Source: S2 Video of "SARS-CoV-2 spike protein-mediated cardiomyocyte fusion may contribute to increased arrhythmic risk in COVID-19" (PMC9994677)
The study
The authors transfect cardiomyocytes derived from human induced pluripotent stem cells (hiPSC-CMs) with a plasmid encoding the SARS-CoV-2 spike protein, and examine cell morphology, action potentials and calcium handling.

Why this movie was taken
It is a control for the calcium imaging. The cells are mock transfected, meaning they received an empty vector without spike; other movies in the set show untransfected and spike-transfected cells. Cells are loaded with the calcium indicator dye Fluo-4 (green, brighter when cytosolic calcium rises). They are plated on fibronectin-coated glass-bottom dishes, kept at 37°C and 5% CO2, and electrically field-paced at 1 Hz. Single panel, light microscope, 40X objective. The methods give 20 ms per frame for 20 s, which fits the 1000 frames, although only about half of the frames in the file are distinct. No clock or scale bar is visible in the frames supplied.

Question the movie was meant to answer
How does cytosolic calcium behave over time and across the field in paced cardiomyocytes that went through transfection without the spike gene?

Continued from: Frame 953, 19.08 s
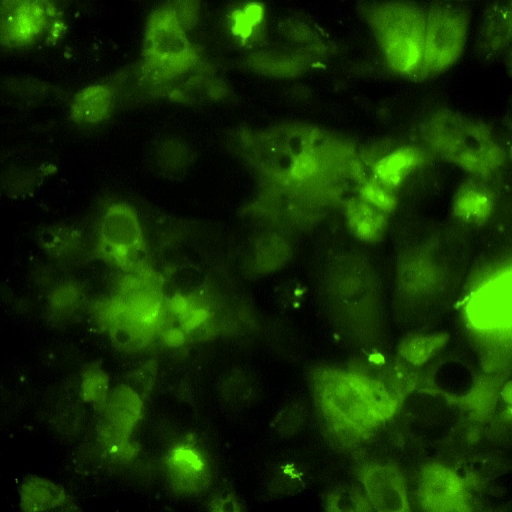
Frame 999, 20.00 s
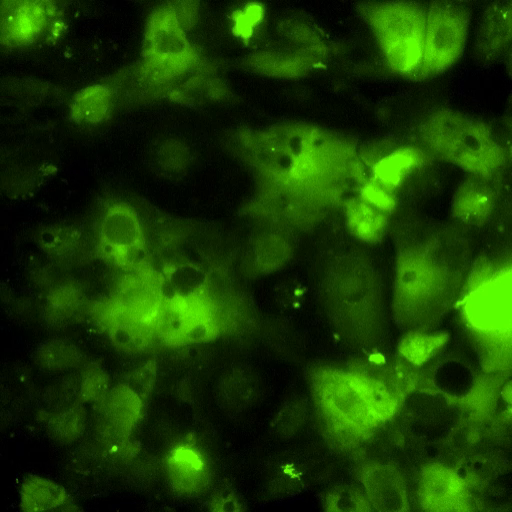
The mock-transfected cardiomyocytes finish clearing the twentieth load and answer a twenty-first stimulus, so the 1 Hz rhythm continues to the end of the recording. Fluo-4 is lowest near 19.68 s, rises at once, is high across most of the field at 19.84 s and is falling by 20.00 s. The field's rise is now about 64% of that on the first full beat. Non-beating debris has dimmed by a similar amount, so bleaching could account for it. Several cells, such as the chain's end cell and the large cell at the lower right, rest brighter than at the start despite bleaching, which suggests a small build-up of resting calcium there.

The broad cell beside the saturated mass takes its strong turn, still bright around its dark spot at 20.00 s while most of the field dims. The rounded cell beside the chain gives its small, short beat.

Part of the vacuolated cell below the oval cell fills its cytoplasm with calcium around the dark holes. It was weaker one beat earlier, as on previous weak beats of the broad cell, so it alternates in the same phase.

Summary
These cardiomyocytes turn each electrical pulse into a brief rise in cytosolic calcium. In heart muscle generally, L-type entry triggers release from the sarcoplasmic reticulum, and SERCA and sodium-calcium exchange then clear it. Here, mock-transfected cells were clearing one load at 0.00 s and then fired twenty more times, 1.0 s apart, with upstrokes from about 0.66 to 19.7 s and none missed by the field. Fluo-4 peaked 0.16-0.20 s after each upstroke began and fell to half in a further 0.2 s or so. A particle on one cell moved and returned with the beat, so contraction followed at least there.

Beats were not uniform. The broad cell beside the saturated mass alternated strong and weak throughout, about two to one in height. The small cell below it and part of the vacuolated cell below the oval cell were strong on the same beats; the rounded cell beside the chain, an elongated dim cell and some lower-edge cells were strong on the others. Together they cover about a sixth of the responding area. Most cells, including the large central cell, did not clearly alternate.

A few cells also released calcium between stimuli, mainly before 7 s. The clearest was one of the paired cells near the upper edge, where local signals spread at about 1.5, 2.4 and 6.6 s.

The field's peaks shrank by about 36%. Non-beating debris faded similarly, so bleaching could explain this.

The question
Cytosolic calcium followed 1 Hz pacing with fast rises and slower clearance, so transfection without spike left rhythmic calcium cycling intact. Amplitude and duration nevertheless differed between cells, and some alternated from beat to beat. The field's low stayed flat, but several cells rested brighter at the end despite bleaching, so balance of entry and removal was close rather than perfect.

The movie answers the rhythm question clearly and the field question partly. Clipping hides some peaks, Fluo-4 is uncalibrated and bleaches, and dim areas report little. The untransfected movie showed no comparable alternation or local release, and the spike movie with paced cells (S3) showed far more local release between beats. These are single fields with different brightness and cells, so they do not show that mock transfection caused the difference.

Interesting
1. Cells in one field alternate in opposite phases, some beside steady cells. The rounded cell begins rising at the same time on long and short beats, so late excitation is unlikely. Weak coupling and cell-autonomous store or receptor recovery fit. In the broad cell, a dark spot sharpens even on weak beats, which argues against 2:1 capture. I am confident of the pattern, less of its cause. Simultaneous voltage and calcium imaging, slower pacing and caffeine store measurements would test it.

2. The rounded cell's alternation grew: its weak beats were nearly as tall as its strong ones at first but about 60% as tall by the end, with widths of about 240 and 350 ms. Progressive change in stores or excitability, or light-induced stress, could explain this; bleaching alone would not. Recordings at different light doses would help.

3. Spontaneous release occurred without spike. Isolated local release is therefore not in itself a mark of spike; its frequency and spread would have to be compared across many fields. Spontaneous sparks are known in hiPSC-CMs (PMC3567046).

4. The oval cell's centre, probably its nucleus, rises less than the rim but peaks with it, so delayed nuclear calcium is not shown. A nuclear stain with confocal line scans would remove out-of-focus light.

